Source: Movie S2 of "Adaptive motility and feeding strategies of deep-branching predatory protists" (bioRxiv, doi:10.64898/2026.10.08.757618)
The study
The authors film and track single-celled, bacteria-eating flagellates ("typical excavates") grown in the laboratory with their bacterial prey, sort their behaviour into discrete modes, and ask how these relate to prey availability. Excavates have two flagella, anterior and posterior, and a ventral feeding groove in which the posterior flagellum beats.

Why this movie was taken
It is an example of the behaviour the authors class as "foraging" in the marine species Jakoba libera. The supplement lists it as a high-speed movie of two cells along surfaces; whether they appear together or in separate clips is not stated. No genetic or drug treatment is described. Images are label-free transmitted light (apparently bright-field), so grey levels report no marker. The film opens with a title card bearing a green drawing of a cell. The co-cultured bacteria are about 1 µm spots, loose or in surface biofilm. Scale bar 10 µm. A clock is printed (00:06:25 in the last frame); its units are not stated, and playback may not be real time.

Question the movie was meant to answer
How does a J. libera cell behave over time near a surface carrying bacteria, and how does its position relate to them?

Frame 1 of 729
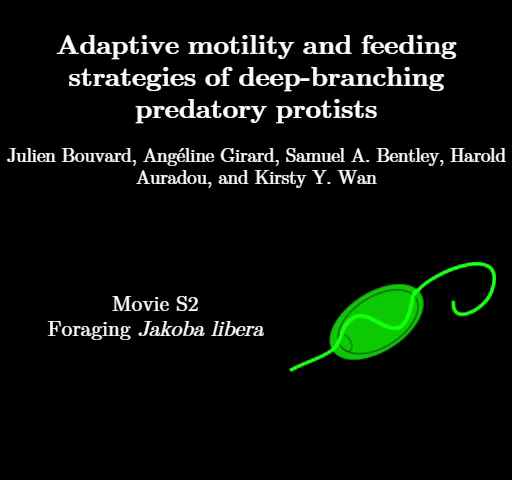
Jakoba libera is a single-celled marine predator that has to bring bacteria into its ventral groove before it can eat them, so both its swimming and its feeding depend on two flagella. The opening card gives only the authors' drawing of this body plan: an anterior flagellum hooks forward from the front of the cell, while the posterior flagellum runs as a wave along the groove and trails past the rear. A small pocket drawn at the groove's posterior end probably marks where prey is ingested.

In typical excavates, other work shows that dynein-driven bending of the posterior flagellum, which carries a vane, draws water through the groove. Bacteria carried in that flow are caught there and phagocytosed. Because the current reaches only a short distance, a cell must either wait for prey to arrive or move to where prey is, and a surface biofilm is a concentrated source.

The movie will test how a foraging cell moves near such a surface: whether it travels, pauses or stays close to bacteria, and how its flagella are deployed. No living cell or bacterium is visible yet, so its present state, including whether it is moving or feeding, is still unknown.

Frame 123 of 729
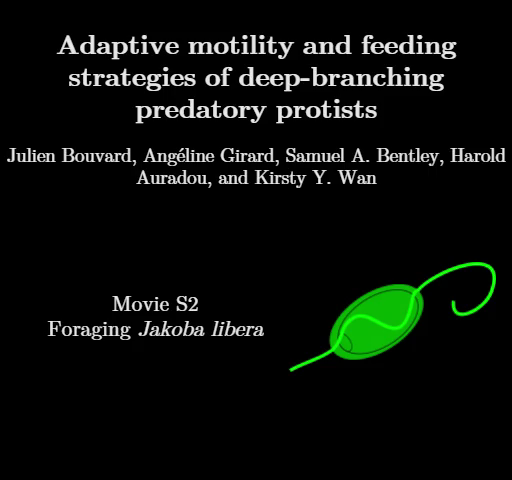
No living Jakoba libera cell has appeared yet, so this interval tells us nothing about its motility or feeding. The frames still hold the authors' drawing, and its flagella keep exactly the same shape. The card only dims slightly, which is a fade in the editing and not a change in a cell.

The unchanging wave drawn along the groove should therefore be read as anatomy, not as a beat: it gives no frequency, wave direction or current strength. Whether a foraging cell travels along the surface or stays beside bacteria, and which flagellum drives it, remains open until the recording begins.

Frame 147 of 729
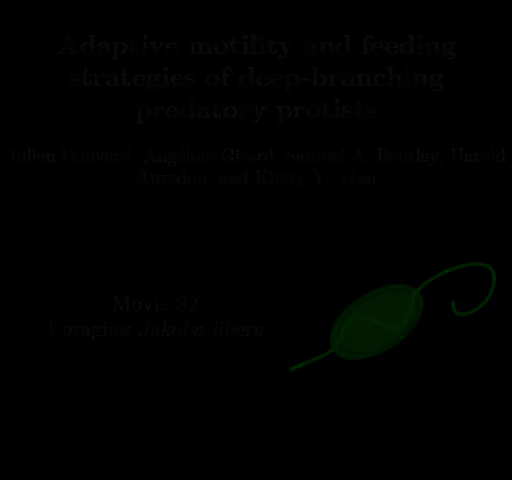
No living Jakoba libera cell or bacterium has appeared yet, so nothing about foraging can be read from this interval. The authors' drawing fades almost to black with both flagella holding the same shape, which is the edit continuing to dim and not a cell losing activity or moving out of focus.

The living recording should follow. The first things to establish will be whether a cell is held at the surface or travelling along it, how close it sits to bacteria, and whether nearby bacteria are drawn toward its groove. Inward movement of loose bacteria would point to a feeding current from the posterior flagellum; displacement of the cell itself past stationary bacteria would instead show that it is searching.

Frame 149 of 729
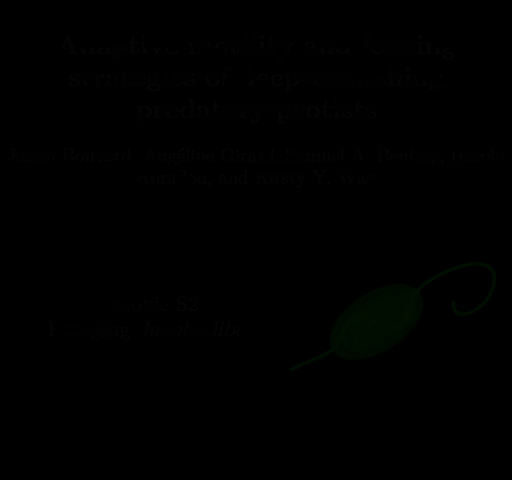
No living Jakoba libera cell or bacterium has come into view yet, so this interval adds nothing about how the predator moves, feeds or positions itself near its prey. The authors' drawing is now almost gone, and both flagella keep the same hooked and wavy outlines as it dims. The groove wave and posterior pocket fade before the rest only because they are faint lines in a darkening image, which says nothing about a flagellum stopping or a groove closing.

The foraging cell's state therefore remains unknown: neither its contact with the surface, nor its flagellar beat, nor its distance from bacteria can be judged until the recording replaces the card.

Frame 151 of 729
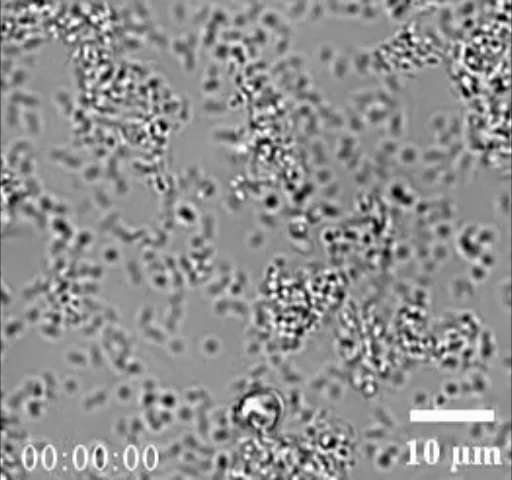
The prey field is now visible, and a *Jakoba libera* cell here would face food in patches: bacteria are packed into clumps roughly 5–15 µm across, with looser cells and nearly bare surface between them. Such clumps probably form where bacteria attach and divide in place, or stick together in a biofilm. For a predator whose feeding current reaches only a short distance, this makes moving between patches potentially worthwhile.

The likeliest predator is the smooth, rounded body about 5 µm across at the edge of a clump, beside the lower margin of the field. It is much larger than any single bacterium, and its strong refraction suggests a thick cell body. No flagellum or groove can be made out, so a rounded, inactive cell or another particle remains possible.

With the clock at zero, this single view shows neither travel nor feeding. Directed displacement or a beating flagellum would confirm which body is foraging.

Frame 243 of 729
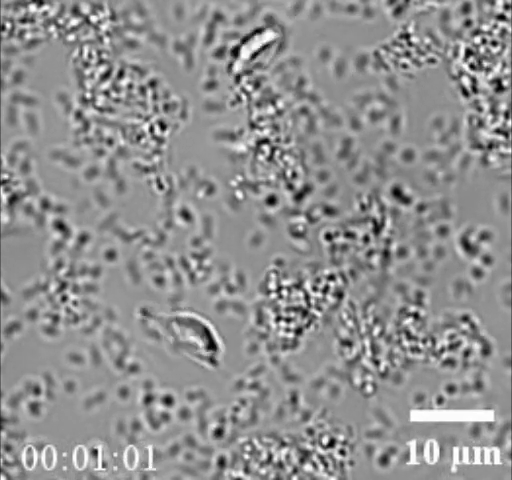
Two *Jakoba libera* cells are now foraging together close to the surface, but in different ways. The rounded body flagged earlier was one of them: it stays at its clump until about 0:20, then leaves as an elongated cell and ends about 12 µm away over sparsely covered ground. From about 0:40 it mostly rests within 1 µm there, with two brief sideways excursions of about 3 µm that are undone within a clock unit or two. The second cell enters at about 0:04 and keeps shuttling between the bacterial clumps, leaving view and focus several times, until one end lies against the central clump. Because the bacterial clumps stay fixed, flow is not carrying the cells, so they are probably propelling themselves.

Both cells alternate between broad and narrow outlines, more likely by rolling and turning than by changing shape. Such turning would point the groove at different patches. The projection from the first cell may be a flagellum, but no beat, current or capture is resolved. If the clock reads seconds, as the same kind of clock appears to in the authors' competition movie, the second cell's largest steps, about 10 µm between samples 1.3 units apart, mean at least 8 µm/s.

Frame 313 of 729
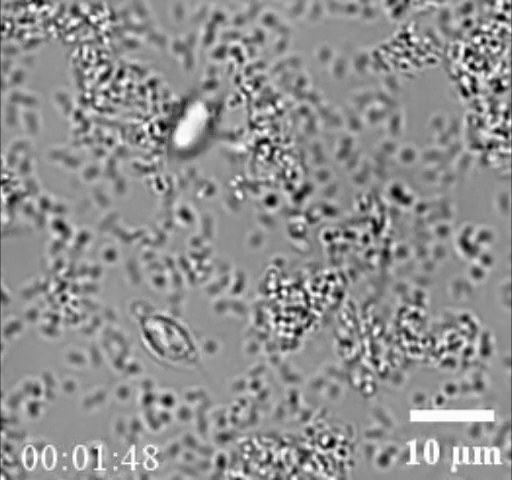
The two *Jakoba libera* cells are now doing different things: one searches a gap between bacterial clumps while the other rests almost in place. Until about 1:19 the searching cell works around its own clump in steps of a few micrometres. By 1:26 it has crossed the gap to a point nearly 20 µm from its start, then it doubles back to the neighbouring clump, where it stays end-on from about 1:31 to 1:37. It then re-enters the gap and shuttles 5–8 µm at a time, ending bright and blurred, so it has probably tipped and risen out of the focal plane. Repeated turning keeps it among the same patches.

The other cell holds its position to within about 0.5 µm for most of the interval. Between 1:35 and 1:38 it is displaced about 4 µm and then returns. A short hooked projection stands at one end and a fine straight thread at the opposite end, fitting the anterior and posterior flagella. Such stillness could mean feeding or tethering. A bacterium-sized particle beside it stays put, so no inward current is evident, although a particle stuck to the surface could not report one. No capture is visible.

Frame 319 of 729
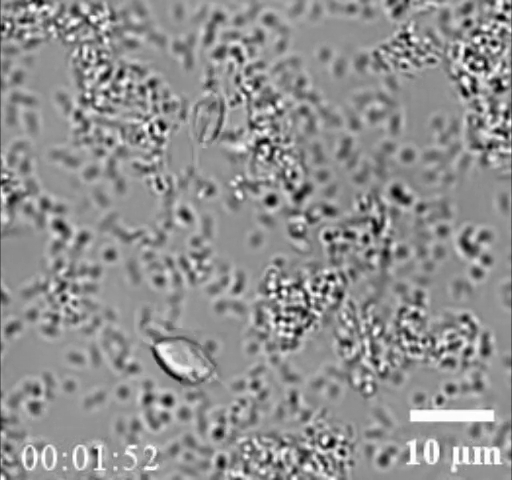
Both *Jakoba libera* cells are making short repositioning moves within their patches rather than leaving them. The searching cell shifts about 4 µm within one clock unit, then comes back roughly 3 µm in smaller steps, still between the same two clumps. It changes from a bright blur to a sharp outline with lengthwise internal lines, so it has probably tipped flat and returned to the focal plane. Those lines may be groove margins, but which face is visible is uncertain.

The other cell holds still for two clock units, then is displaced about 3 µm with a slight turn. It moves toward the end carrying a fine straight thread, while a thicker, curved filament is left extended from the opposite end. That pairing fits a posterior thread and a hooked anterior flagellum, so the cell is probably slipping backward. A taut posterior flagellum attached to the surface could draw it back when the anterior flagellum stops pulling, but no attachment is resolved.

This move brings the cell up against the bacterium-sized particle, which has not moved. Here the predator closes the distance, and neither an inward current nor capture is visible.

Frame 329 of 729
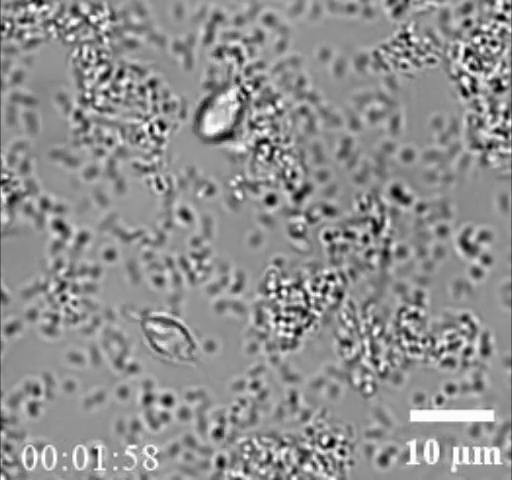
Both *Jakoba libera* cells keep making rapid out-and-back moves, sampling their patches without leaving them. The searching cell first turns nearly edge-on in place, then appears about 9–10 µm farther along the gap by 1:54 and is back roughly halfway one sample later. It rests there with a thin straight filament, probably the posterior flagellum, trailing some 5 µm behind it. It then backs up about 3 µm and becomes broad and strongly refractive against the neighbouring clump, so it has probably rolled or tilted again. A trailing flagellum stuck to the surface could pull it back, but reversed swimming is equally possible because no attachment is resolved.

The other cell returns from its last displacement to almost the same resting spot, is displaced again at 1:54, and then comes forward once more, settling a few micrometres farther on. It keeps a short curved filament at its forward end and a fine thread behind, fitting anterior and posterior flagella. The bacterium-sized particle beside it does not move, so repeated approach did not lead to capture.

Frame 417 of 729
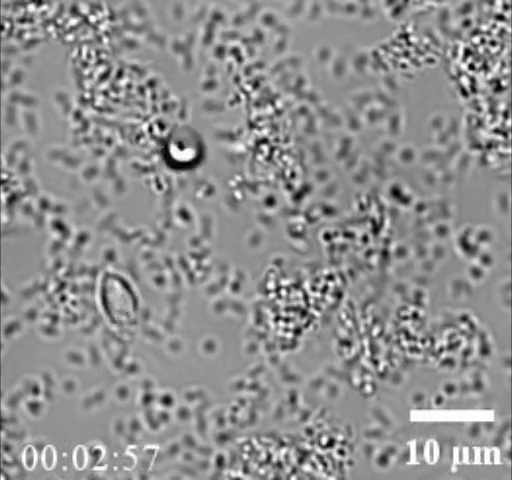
Both *Jakoba libera* cells now hold a local station, each interrupted by brief excursions. The searching cell moves to the far end of the neighbouring clump and stays there from about 2:03 to 2:51, roughly 48 clock units, mostly within 2–3 µm. Its crescent and broad profiles alternate, so it is probably rolling about its long axis and presenting its groove to bacteria and then away. It then crosses toward the opposite clump in 6 clock units, reversing once on the way, and ends about 14 µm from its start with a round, strongly refractive outline that suggests it has tipped on end.

The other cell mostly rests over sparsely covered ground, but at 2:01, 2:14–2:18 and 2:39 it is displaced 3–8 µm, and each time it comes back close to where it had been. These displacements run toward its posterior end, while the anterior flagellum stays reaching forward. A posterior tether kept taut by the pulling anterior flagellum would fit, though active reversal remains possible. Between 2:51 and 2:57 it drifts forward a few micrometres to a loose group of bacteria.

A bacterium hidden beneath this resting cell reappears whenever the cell shifts, so being covered did not lead to capture. The clumps keep their arrangement, and neither visit visibly depleted them.

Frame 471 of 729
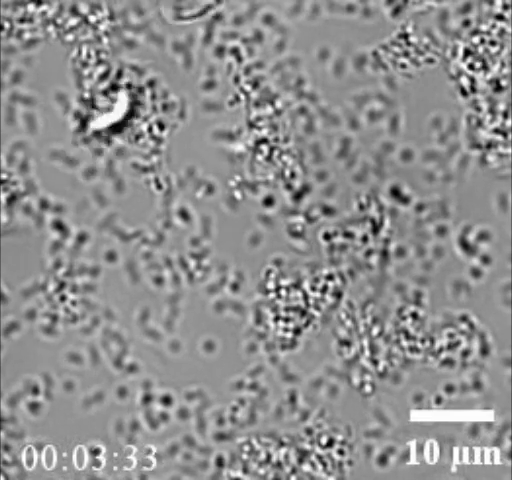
The two *Jakoba libera* cells converge on one dense clump from different sides: the one that had been resting now travels there, while the searching cell keeps moving around it. The searching cell touches the clump at about 2:59 and is some 10–12 µm away two to four clock units later, with a thin filament, probably the posterior flagellum, trailing behind. It then moves to a neighbouring clump and back beside the dense one by 3:11, and finally works to and fro, partly out of view.

The other cell leaves its loose bacteria and covers about 19 µm in 19 clock units, including steps of about 10 µm between successive samples, then slows at the dense clump. At 3:11 the two cells are about 11 µm apart. There it makes shifts of 4–5 µm along the edge and finally over the bacteria, alternating broad and crescent profiles, so it is probably rolling its groove toward and away from prey. Arrival followed by short, turning moves would fit slowing on contact with dense prey, but attraction to the clump cannot be separated from a chance encounter. The bacteria largely keep their places, and neither a feeding current nor capture is resolved.

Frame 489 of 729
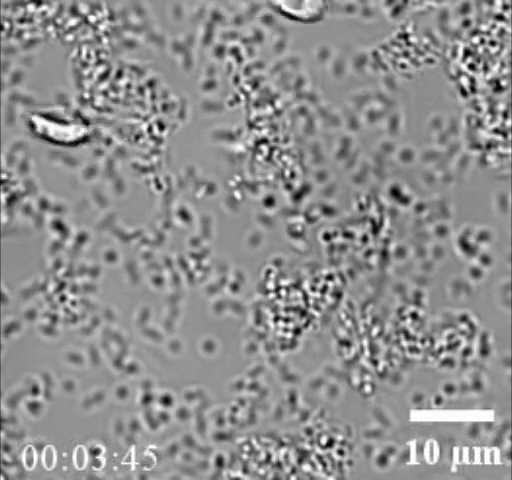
The *Jakoba libera* cell at the dense clump now works along its edge in short hops, so abundant prey does not hold it still. It moves on and off the margin by 2–3 µm at almost every sample while alternating between broad and crescent profiles, which supports rolling of the groove toward and away from prey. It then swings farther out, ending about 6–7 µm from where it began, beside the clump over sparse ground. Faint, blurred structures at its outer end may be the anterior flagellum.

Thin lines lie across the uncovered bacteria, but they were already there in the opening view, before any cell reached this clump. They are therefore part of the biofilm, perhaps matrix strands or aligned bacteria, and not a flagellum left attached by the cell. The uncovered area still holds bacteria; small losses cannot be judged.

The other cell backs up about 4 µm, then works roughly 17 µm along past neighbouring bacteria with two reversals, partly out of view. No capture is resolved for either cell.

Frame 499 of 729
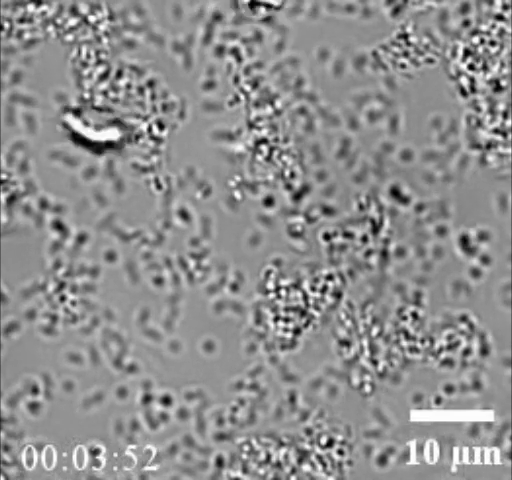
The *Jakoba libera* cell at the dense clump comes back onto it, so its move to sparse ground was a brief excursion. It swings from lying alongside to standing crosswise at the clump's edge, then moves about 4 µm over the bacteria within two clock units. It stays there about two more with its broad face showing, then slides back about 2–3 µm to the margin as a crescent, probably rolling its groove to a new angle.

The lines that run from the cell's concave side into the clump are the same fixed strands seen before it arrived, so its return cannot be credited to a flagellum attached along them. The short shuttle more likely comes from active flagellar beating, with or without a tether too fine to resolve. Dark dots inside the broad cell could be food vacuoles or bacteria seen through it.

The other cell also shuttles, in moves of 3–6 µm around the end of the adjacent bacterial strip. The bacteria stay put, and no capture is resolved.

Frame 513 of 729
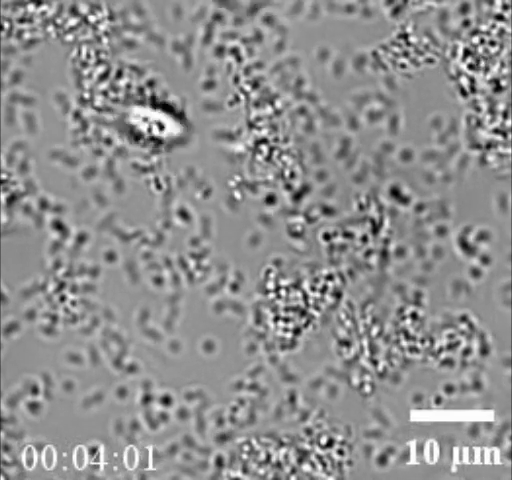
The *Jakoba libera* cell at the dense clump works its edge by shuttling and rolling, then crosses to the opposite side. It moves on to the bacteria, off to the margin and on again, covering about 4–5 µm per leg, with its broad face showing when it lies on the clump and a narrow crescent when it is off it. A third swing outward is followed by a tilt, and it then appears about 8 µm away across the clump one sample later. In this way one clump is sampled from several positions.

The strands across the clump stay where they have always been while the cell comes and goes, so they do not explain its path. The coupling of position and profile suggests that each leg includes a roll that turns the groove over the bacteria and then away, but the flagella driving it are not resolved. A dark dot inside the cell coincides with a bacterium already in the clump, so it is more likely that bacterium seen through the cell than a food vacuole.

The other cell shuttles in and out of view, briefly showing a filament about 5 µm long. The clump remains in place, and no capture is resolved.

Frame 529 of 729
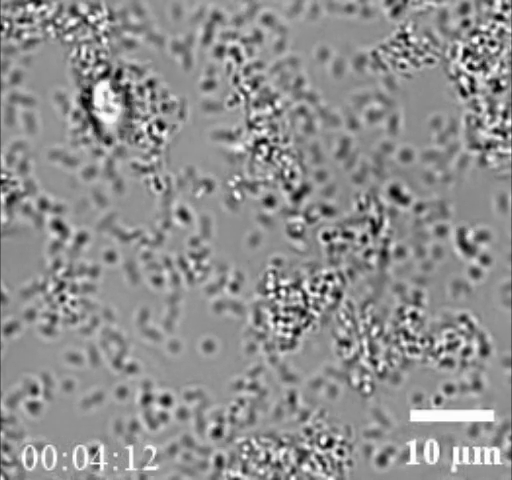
The *Jakoba libera* cell at the dense clump stays there and samples it again, first by turning at one edge and then by swinging around to the other side. Until about 4:09 it makes hops of about 2 µm and turns more upright, with its broad face showing. It then moves about 5 µm up along the edge and another 5 µm across, reaching the opposite side by 4:12 as a narrower outline, so it has probably rolled. The path is an arc over the bacteria and not a straight pull back.

The lines that point from the cell into the clump are the biofilm strands seen from the start; they disappear from view only where the cell covers them. No attached flagellum is shown, and active swimming is the simpler reading.

The dark dot stays in the clump when the cell leaves, confirming it was a bacterium beneath the cell, not a food vacuole; it was covered but not eaten. A loose bacterium several micrometres away pivots without being drawn closer, so no current reaching it is evident. The other cell is mostly out of view, showing only its edge at the border of the field.

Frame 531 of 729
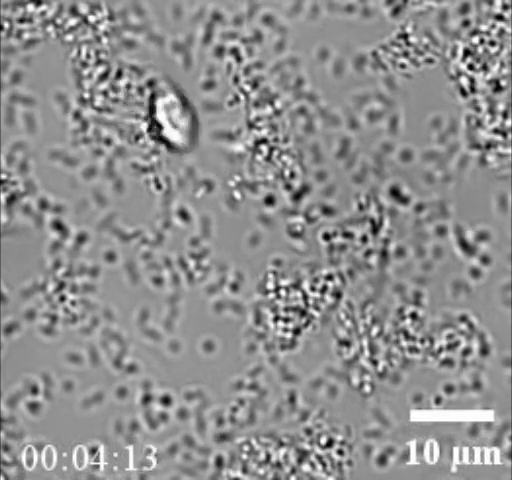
The *Jakoba libera* cell crosses the dense clump again, undoing its last move almost at once. It travels about 8 µm within one clock unit and ends at the edge it had just left, with its broad face showing where it had been narrow, so it has probably rolled on the way. Steps this long between samples have occurred before in both cells, so crossing a whole clump quickly and then turning on it is part of their ordinary foraging.

The strands spanning the uncovered bacteria are fixed parts of the clump and were there before the cell came, so they are not evidence that a posterior flagellum ties the cell to the place it left. Both the outward and the return leg probably depend on active flagellar beating, though no beat is resolved at this sampling.

The uncovered bacteria remain in place and no capture is visible. The other cell is still out of view.

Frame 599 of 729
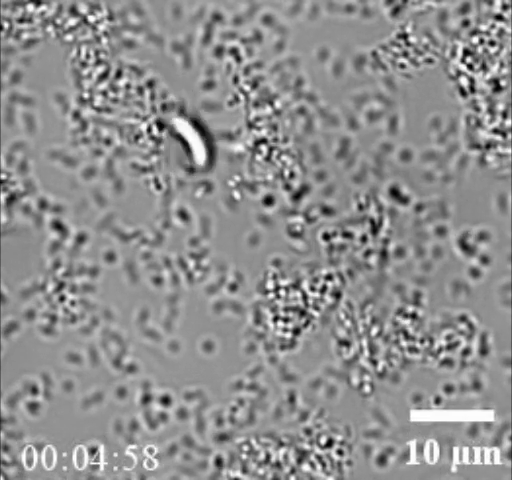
The *Jakoba libera* cell makes its longest stay yet at the dense clump, but it is an active one. From 4:13 to about 4:53 it keeps returning to the same edge with its broad face showing, shifting about 2 µm from sample to sample. Several times it swings 3–5 µm along or away from the edge, and in two cases it is back within half a micrometre one sample later. Then between 4:53 and 4:57 it swings about 10 µm away as a crescent, and by 4:58 it has come back almost 12 µm in a single step, to lie just off the clump. Abundant prey can therefore coincide with a sustained stay, though not with stillness.

In some views a fine straight thread leaves one end of the cell and a faint, changing structure lies beyond the other; these fit a trailing posterior and a beating anterior flagellum. Return to the same spot would fit tethering, but the attachment is not resolved. In the authors' companion movie of an attached feeding cell, the cell body also rocks as its hooked flagellum beats.

A dark bacterium touching the cell's inner side through much of the stay remains in the clump afterward, so lying against the predator did not lead to its capture. The other cell remains out of view.

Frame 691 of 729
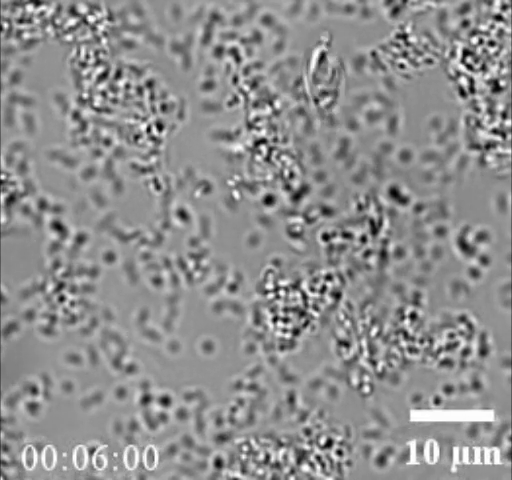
The *Jakoba libera* cell finally leaves the dense clump and crosses to another patch, then settles where bacteria are only loosely scattered. Until about 5:10 it stays within 2–3 µm just off the clump's edge, tipping from crescent to oval to round. It then moves off with long steps, passing the top of the neighbouring bacterial strip as a bright blur, so it has probably lifted from the focal plane, and arrives about 16 µm away by 5:26.

There it rests within about 1 µm until 5:37, end-on. Between 5:38 and 5:43 it is thrown 4–8 µm to and fro, with a hooked flagellum still reaching from its anterior end toward the place it had been, and then it returns. It next flattens into a sharply focused oval, so it has probably settled parallel to the surface. Stopping here means that dense prey is not required for a pause. Its pointed end carries the flagellum, and the lengthwise lines may be groove margins.

The vacated clump still holds its bacteria, including the dark one, and no capture is resolved. The cell can be followed step by step from the clump, so it is the same individual.

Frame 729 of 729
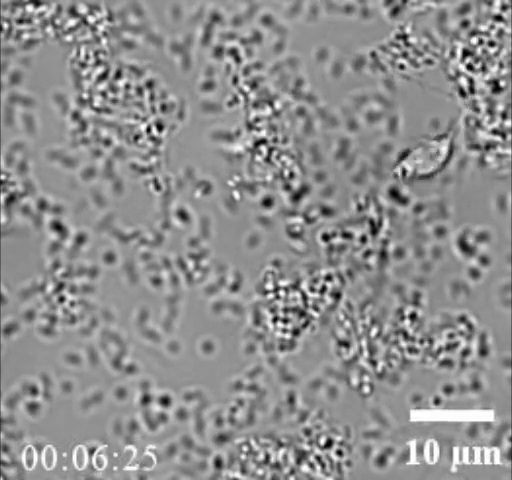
The *Jakoba libera* cell ends its stop among scattered bacteria and crosses to bare ground beside a large bacterial mass, so stopping there was another temporary pause. Until 6:12 it hops 3–4 µm sideways and back several times while its outline alternates between narrow and broad, probably by rolling. A filament at its pointed end arches over by several micrometres and changes shape from sample to sample. It resembles the hooked anterior flagellum of a swimming cell in the authors' companion movie, which supports reading this end as the front.

The cell then withdraws about 7 µm toward the border of the view, reaches the small clump end-on by 6:18, and goes on to the edge of the large mass by 6:23. It is strongly refractive there, so it has probably tilted or lifted from the focal plane. In the last view it lies flat about 6 µm away, with its pointed end drawn into a filament that reaches the edge of the mass. The filament was not there before the cell came, so it is probably a flagellum, but which one and whether it is attached are not resolved.

Across the movie, foraging combines local reorientation, pauses and moves between fixed patches. No capture or feeding current was resolved, so feeding success remains unknown.

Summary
*Jakoba libera* needs flagellar propulsion to reach prey and, in typical excavates, uses posterior-flagellum beating to draw bacteria into its groove. Here, two cells forage by combining local stays, rolling, rapid out-and-back excursions and moves between fixed bacterial patches; the individual beat is not resolved.

By 0:40 one cell has left its clump for sparse ground about 12 µm away. It stays there until about 2:50, advancing only about 6 µm but repeatedly being displaced 3–8 µm and returning. Meanwhile the other shuttles among clumps, ranges nearly 20 µm through a gap, and holds at one clump from about 2:03 to 2:51 before crossing 14 µm to a dense clump. By about 3:19 the first cell has travelled some 19 µm to that dense clump.

That cell shuttles on and off the clump until 4:13, then keeps returning to one edge for about 40 units, with excursions of 3–5 µm and one of about 10 µm. After 5:10 the same cell leaves, settles among scattered bacteria from 5:26, and ends on bare ground beside a large mass at 6:25. No capture is visible.

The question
The movie answers the question partly. It clearly shows intermittent, patch-to-patch foraging: both cells share one field, linger, turn and shuttle over a few micrometres, then move on (frames 243–417, 471–531, 599–729). Their position is only loosely tied to prey. One cell stays actively at a dense clump (frames 531–599), but its longer and stiller stay was over sparse ground (frames 211–409), and it settles again where prey is sparse (by frame 691). Whether bacteria attract or stop cells remains unanswered, because there is no prey-free comparison and few visits. Feeding is also unanswered: no current or ingestion is resolved, and cells may hide small losses beneath them.

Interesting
1. A resting cell is repeatedly displaced toward its posterior end, with its anterior flagellum still reaching forward, and then returns, sometimes to within 1 µm (frames 295–391). A taut posterior tether opposed by anterior pulling would explain this. Confidence is moderate for the pattern and low for the cause, because active reversal is possible and no attachment is seen; the lines across the dense clump are permanent biofilm strands, not tethers. High-speed imaging of labelled flagella, or cutting the posterior thread with a laser, would test this.

2. A dark bacterium was covered, and later touched, without being eaten (frames 513–599), and another survived beneath the resting cell (frames 353–417). Contact may be insufficient because surface adhesion resists the current, the groove faces away, or the cell rejects it. Confidence is high that these bacteria escaped, but low for the reason. Fluorescent bacteria with different adhesion, offered loose or attached, would separate these.

3. The second cell reached a clump that the first had just touched (frames 417–471). It could be following a chemical cue or, equally, have met a nearby patch by chance; confidence in attraction is low. In the authors' companion movie two cells also exchange places at one spot, so some sites may be favoured. Many tracks around live clumps, killed clumps and inert beads could be compared with simulated random movement.

